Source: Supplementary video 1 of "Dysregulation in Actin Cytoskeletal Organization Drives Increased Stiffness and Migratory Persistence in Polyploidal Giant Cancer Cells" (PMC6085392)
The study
The authors compare polyploidal giant cancer cells (PGCCs) with the other, non-polyploidal cells in cultures of MDA-MB-231, a human triple negative breast cancer line. They examine mechanics, cytoskeleton, nuclei and migration. In fixed, stained cells they define PGCCs by a nuclear area at least 2.5 times the population average (about 250 µm² or more).

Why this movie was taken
It is from the random motility experiment. Cells were seeded sparsely on collagen-coated wells, left to adhere for 24 h and stained with Hoechst 33342, which labels DNA, so the bright objects on the dark field are nuclei; cell bodies are not labelled. No drug is mentioned for this movie. It is a single greyscale widefield fluorescence view, with no marks showing which cells are PGCCs. The caption says 16 h; the methods say images every 10 min for 12 h, and the file has 74 frames, so the exact interval is unsure. No clock is printed. Scale bar 25 µm.

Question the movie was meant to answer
How do individual cells move over time without a directional cue, and does movement differ between cells with very large nuclei and the others?

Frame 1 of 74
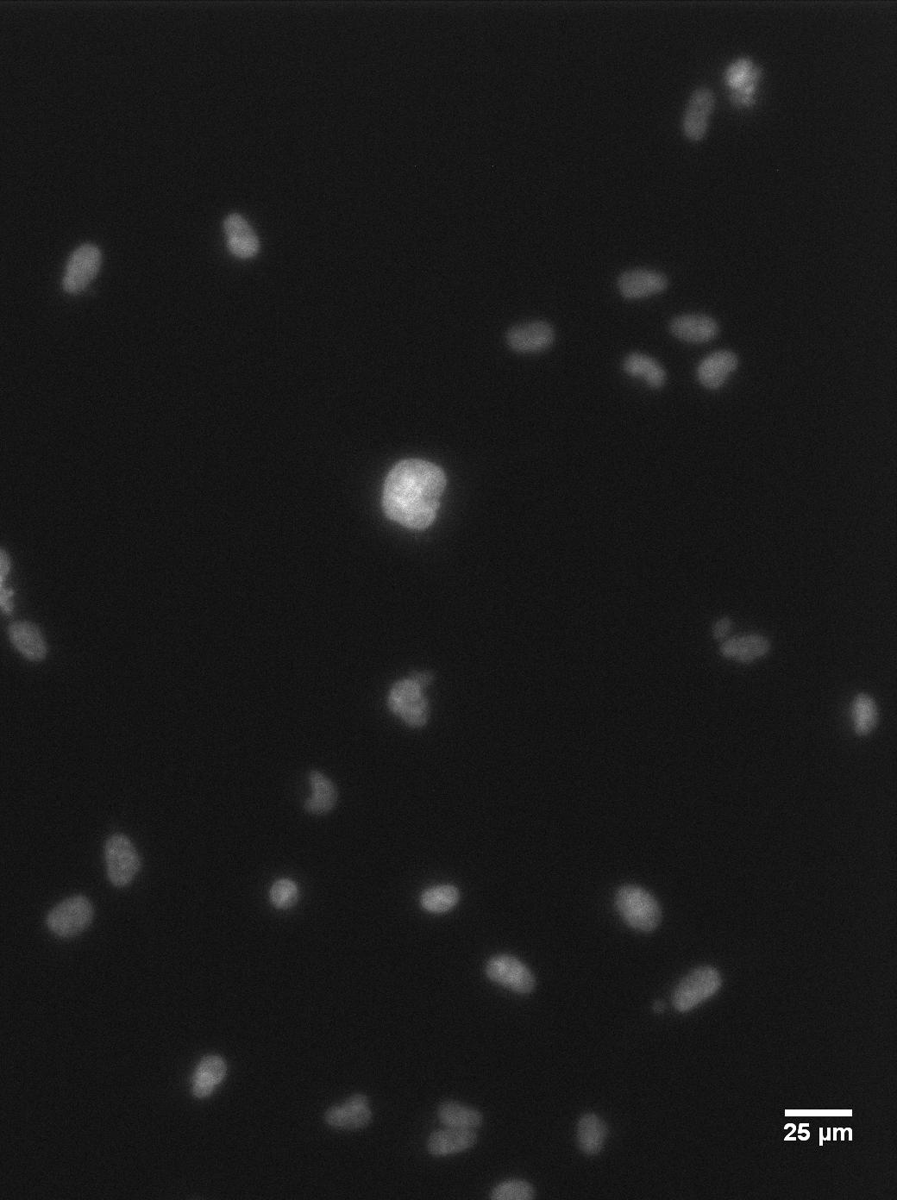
These are MDA-MB-231 cells, a mesenchymal-like breast cancer line, crawling on collagen. Such cells normally extend actin-driven protrusions, grip collagen through integrins and retract the rear by actomyosin contraction, while cytoskeletal links carry the nucleus along. Hoechst shows only DNA, so each nucleus stands in for its unseen cell. Without a directional cue, each cell should polarise and turn on its own, and the experiment asks whether a cell with a giant nucleus travels as far as its neighbours.

The population is sparse and mostly in interphase, with smooth oval nuclei roughly 15–20 µm long and no clear mitotic figure. One cell stands apart: its nucleus is about 23 by 27 µm, or some 450–490 µm², well above the study's 250 µm² cutoff for PGCCs. It is also brighter and lobed, consistent with extra DNA, though a thicker nucleus or tighter chromatin could also brighten it. Such cells probably arise by failed division or fusion; this frame cannot say which. Indented nuclei, and small DNA bodies beside three others, possibly micronuclei, suggest the genome instability common in this line. A bright lobulated object near the top could be one abnormal nucleus or two overlapping DNA bodies. Elongated nuclei may hint at cell axes, but one frame cannot show speed or direction.

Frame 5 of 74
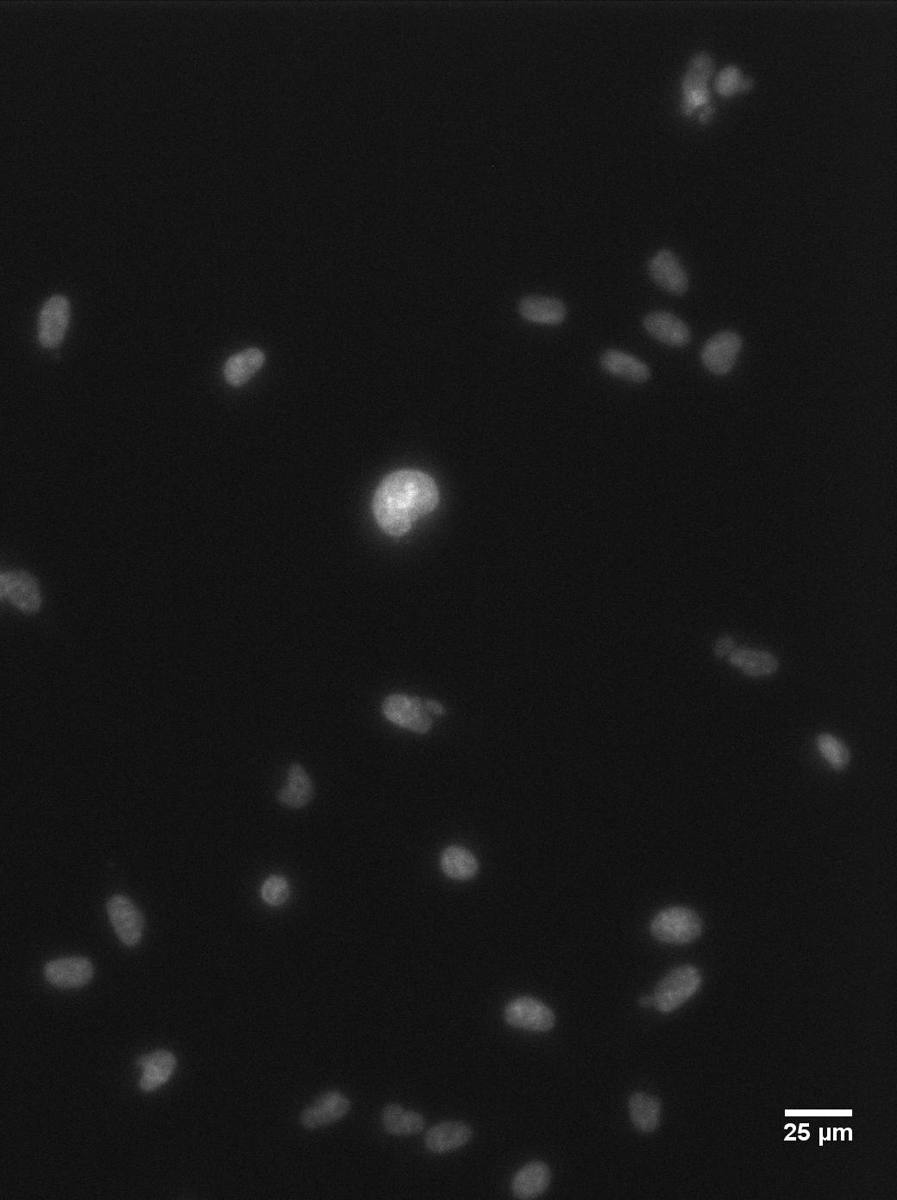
The cells are now crawling independently, and the giant-nucleus cell is among the least displaced. Over about 40–50 min its nucleus shifted only some 4–5 µm while its outline became kidney-shaped with a deeper notch, so the cell is still pushing or pulling on it. Several neighbours carried their nuclei 15–22 µm, and the fastest about 49 µm, roughly 1 µm/min. Headings differ, which argues against stage drift or a shared cue. Movement is also uneven: one nucleus barely shifted before advancing, as expected if protrusion, adhesion and rear release alternate.

Size cannot be the whole explanation, because a small round nucleus stayed equally put. The giant cell could be poorly polarised, strongly adherent or simply pausing.

Ordinary nuclei deform readily: one bent nucleus straightened into an oval while another gained a notch, probably under cytoskeletal load. The small DNA bodies stayed beside their main nuclei, supporting micronuclei or nuclear buds within the same cells. Two nuclei near the bottom overlapped, then separated, which fits cells passing, not dividing.

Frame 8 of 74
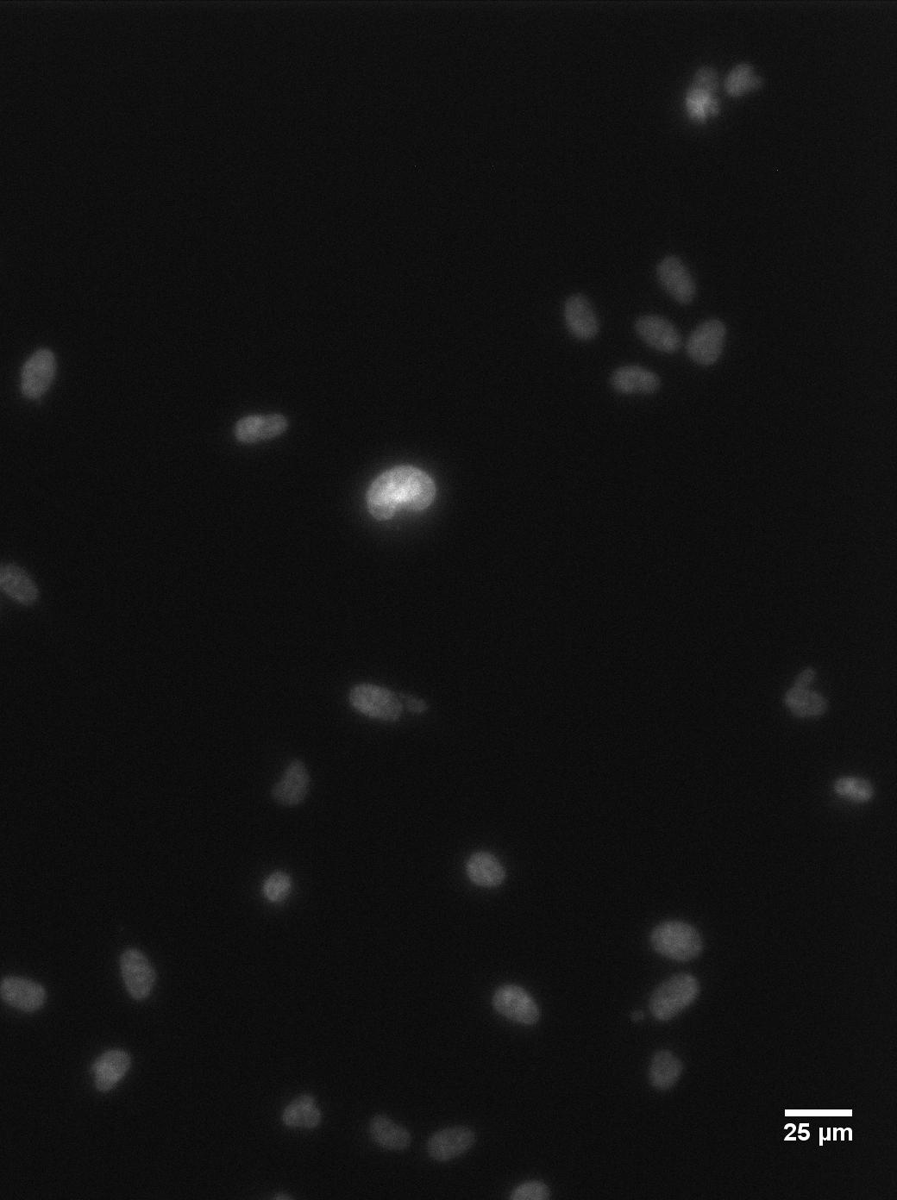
The giant-nucleus cell is still reshaping its nucleus without carrying it far. Over three frame intervals, about 30–40 min, it wavers and ends only about 4 µm away, while flattening, mostly in the last interval, into a bean about 26 by 20 µm. Its smaller projection probably reflects cytoskeletal squeezing or tilting, since nothing was visibly shed.

Several ordinary cells migrate persistently: its upper-left neighbour carries its nucleus about 24 µm in fairly even steps, stretching it along an axis angled to its path, so nuclear shape is a poor guide to heading. Two small nuclei, including the earlier round one, remain almost still, so low motility is still not unique to the giant cell.

Beside one ordinary nucleus, a small DNA body now has a clear gap, favouring a micronucleus over a bud, though a thin bridge could be missed. Another body trails its advancing nucleus, and a third stays attached as its nucleus turns, consistent with both travelling inside the same cell.

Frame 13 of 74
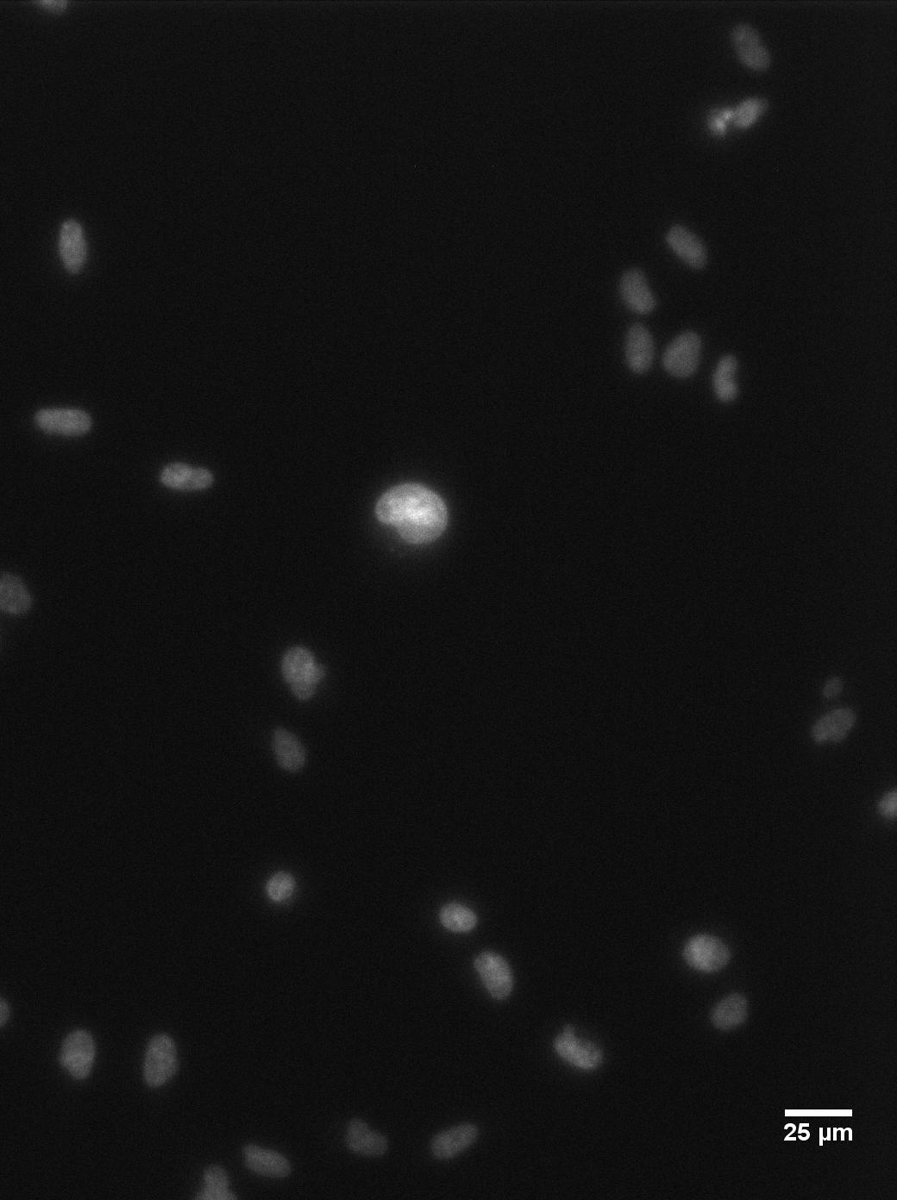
The giant-nucleus cell keeps remodelling its nucleus while making little headway: about 8 µm net over five intervals, roughly 50–65 min. Its nucleus compresses toward a narrower bean, then rounds out, with the small lobe still attached, suggesting reversible deformation or tilting under fluctuating cytoskeletal load.

Most ordinary cells travel farther, often in bursts. The giant cell's upper-left neighbour hesitates, reverses heading, then carries its nucleus some 24 µm in the last interval, as a cell might after repolarising and releasing its rear. Another cell's nucleus turns from upright to nearly horizontal. The small round nucleus stays put, so immobility is still not specific to the giant cell.

On the right, a separated DNA body follows its migrating nucleus, strengthening the micronucleus reading. Near the top, a slender ordinary nucleus moves off a compact, fragmented bright body that it had been overlying, and a second, smooth oval nucleus is left beside the fragments. The fragments could be apoptotic chromatin, but Hoechst alone cannot confirm death.

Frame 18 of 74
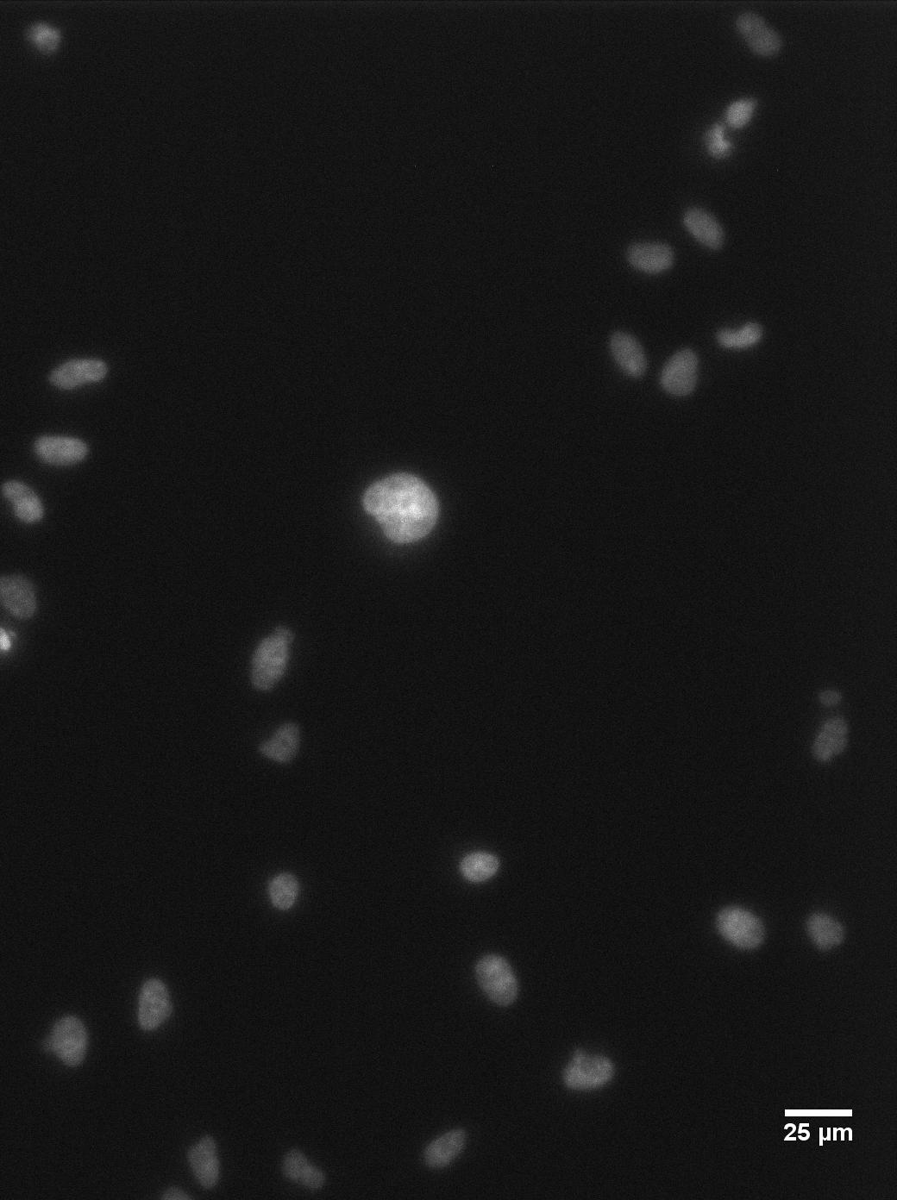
The giant-nucleus cell remains nearly stationary, ending about 4–5 µm away after five intervals, roughly 50–65 min. Its nucleus rounds from about 27 by 22 to 28 by 26 µm while keeping its small lobe, consistent with eased compression or tilting rather than DNA loss.

Its former upper-left neighbour instead travels about 62 µm: three runs of 16–18 µm, then slower steps as its nucleus turns upright and then oblique beside another nucleus. Contact may have redirected it, but the cell edges are unseen. Another cell on the left turns its nucleus crosswise and carries it broadside-on down the left side, about 47 µm in all, so nuclear elongation again fails to mark heading.

Low motility remains shared: the small round nucleus and a normal-sized oval one move only about 2–3 µm each. The right-hand micronucleus keeps pace with its main nucleus across a persistent gap. Near the top, the smooth oval nucleus and the compact, fragmented body pivot together while almost touching. They were apart at the start of this stretch, so they are more likely two neighbours, perhaps a live cell and a dying cell's remnant, than pieces of one nucleus.

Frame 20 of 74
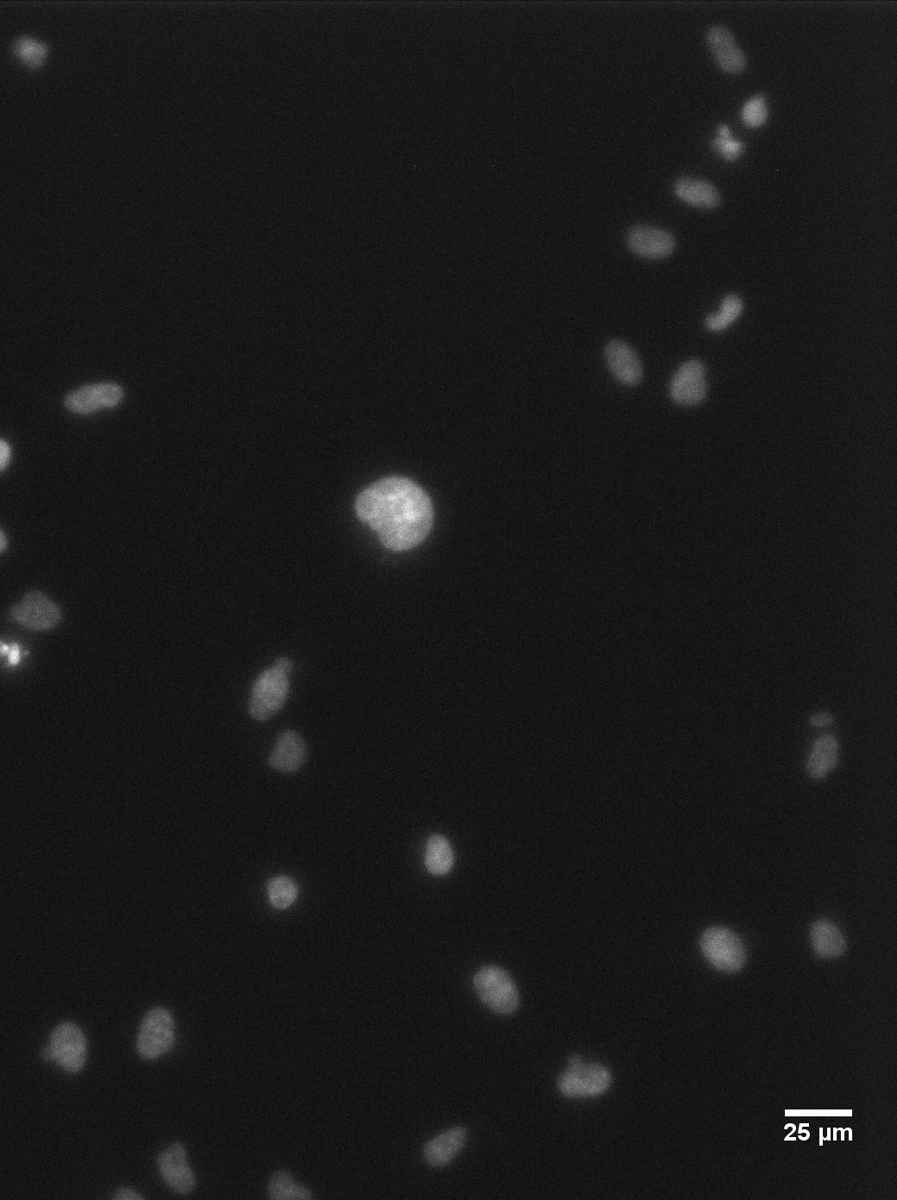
The giant-nucleus cell stays nearly put, shifting its nucleus about 3 µm over two intervals (roughly 20–26 min). The nucleus keeps its rounded, notched outline and attached lobe, so the earlier rounding has held.

Ordinary cells remain far more mobile, and unsteadily so: nearly all of them outrun the giant cell here, with a median near 9 µm. Below the giant cell, one turns its nucleus upright while carrying it about 13 µm in the first interval, then only a few micrometres in the second. At lower left, another advances about 16 µm and slips back some 4 µm, perhaps as protrusive pull gives way to elastic recoil. Two cells leave at the left edge, where a close-lying pair diverges; contact repulsion is possible, but independent headings would look the same. The small round nucleus again barely moves.

The right-hand micronucleus still follows its main nucleus. Near the top, a gap reopens between the smooth oval nucleus and the lobed, fragmented body, as expected for two separate objects. Similar bright fragments, glimpsed at the left edge before, come further into view and are possibly apoptotic remnants.

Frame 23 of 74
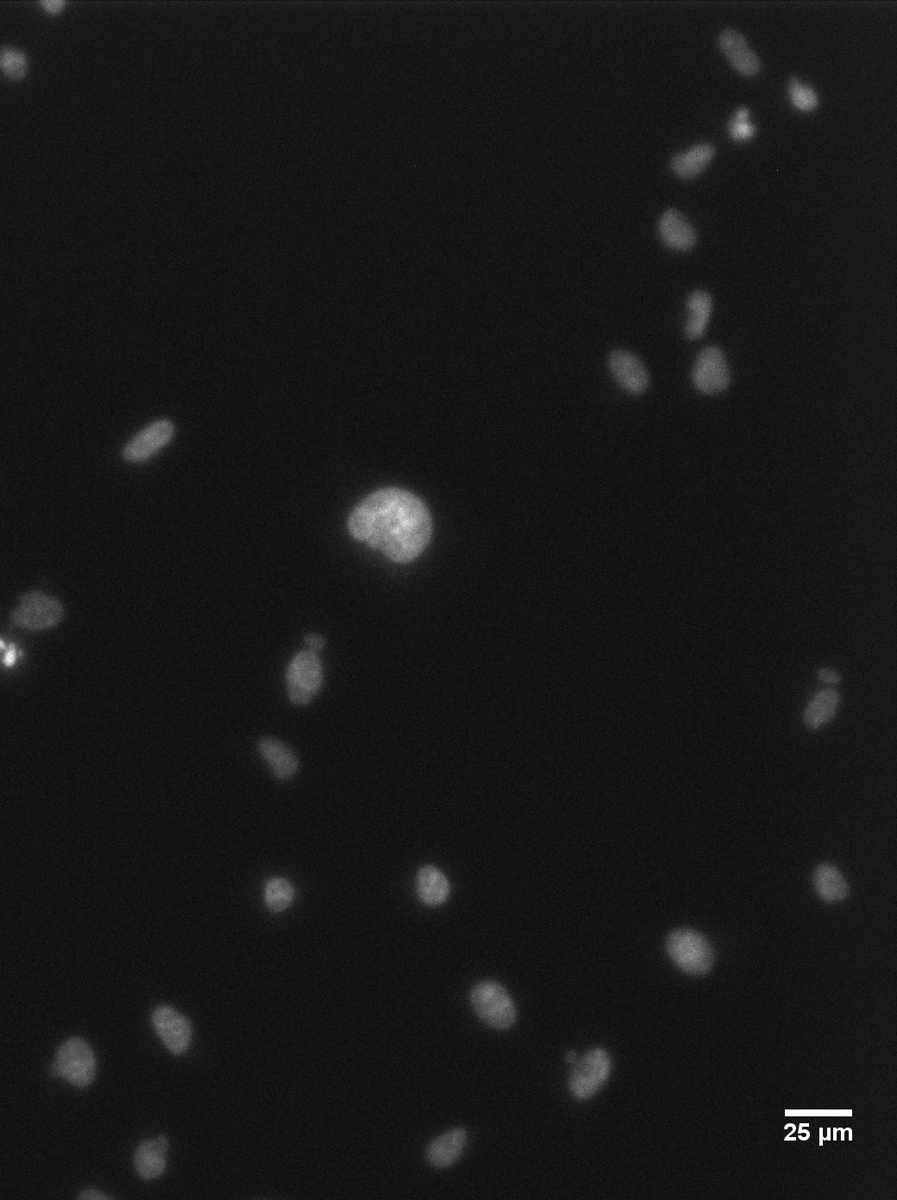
The giant-nucleus cell still makes little headway, ending about 4 µm away after three intervals (roughly 30–40 min). Its nucleus broadens slightly to about 31 by 28 µm as the lobe becomes more prominent and the notch deepens, so force or tilting still reshapes it without much transport.

The cell that earlier travelled broadside-on down the left side is now its upper-left neighbour and carries its nucleus about 26 µm toward it, slowing from some 10 to 7 µm per interval. At lower right, one nucleus covers almost all of its 20 µm in a single interval, then pauses, as sudden rear release could produce. The small round nucleus and a pale one at the left edge barely move.

Near the bottom, a nucleus swings upright and a gap opens beside its small DNA body, favouring a micronucleus over a bud. The right-hand micronucleus, which had been trailing, now leads its nucleus over about 18 µm, so it simply travels with it. Near the top, the smooth nucleus pulls well away from the fragmented body, confirming they are separate.

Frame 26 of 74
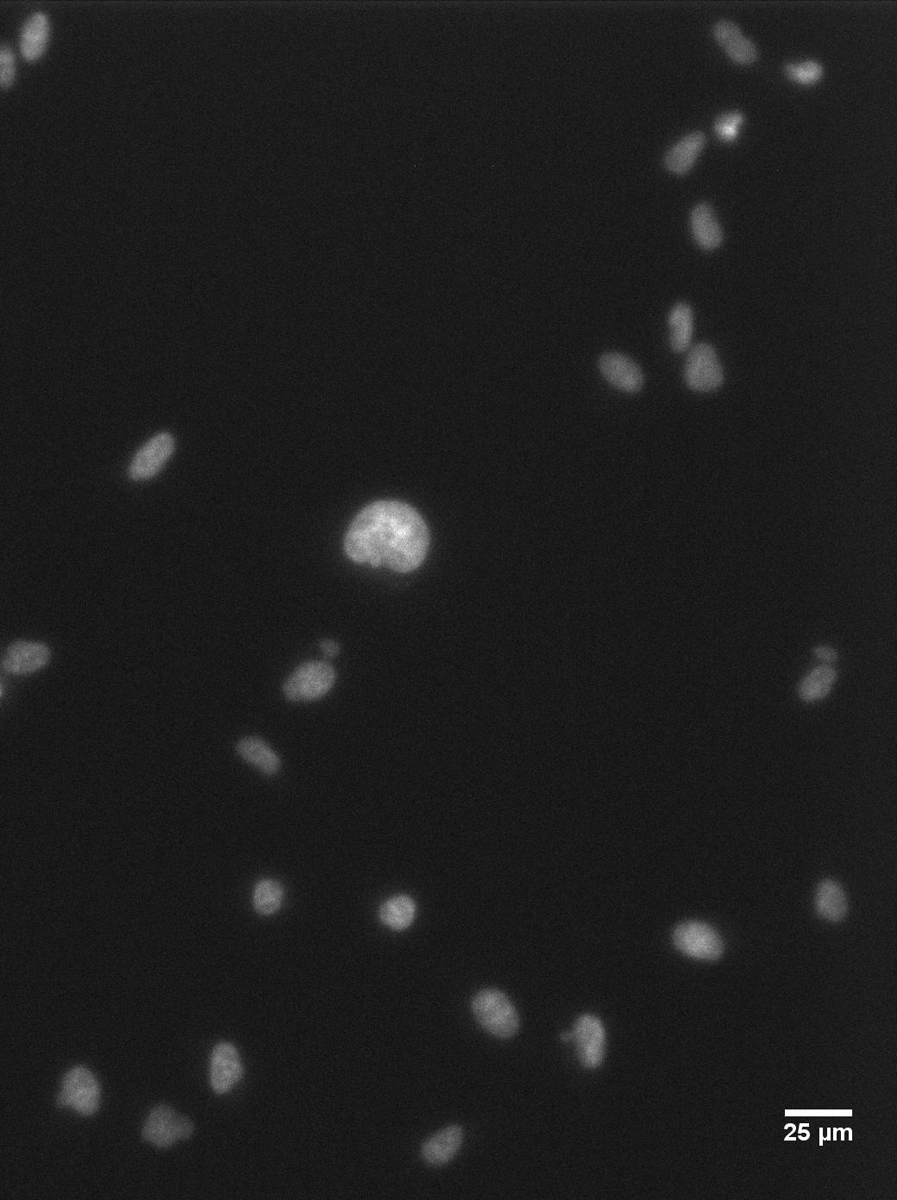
The giant-nucleus cell again holds its place, ending about 4–5 µm away after three intervals (roughly 30–40 min). Its nucleus stays about 31 by 27 µm, but the lobe swings from its left flank to the lower left and the notch from lower left to the underside, a modest turn, so it probably rotates or tilts under cytoskeletal force without the cell advancing.

Around it, ordinary cells switch states. The pale nucleus at the left edge, earlier almost still, travels about 18 µm, so that cell was only pausing; bright fragments shift with it, perhaps stuck to or engulfed by it. The giant cell's upper-left neighbour slows to about 6 µm in total. Near the still nearly immobile small round nucleus, another cell goes 14 µm downward, then turns sharply sideways for about 11 µm, its nucleus rounding, as expected if it repolarises.

Below the giant cell, a nucleus turns far more than its small DNA body, favouring a micronucleus over a rigidly attached bud.

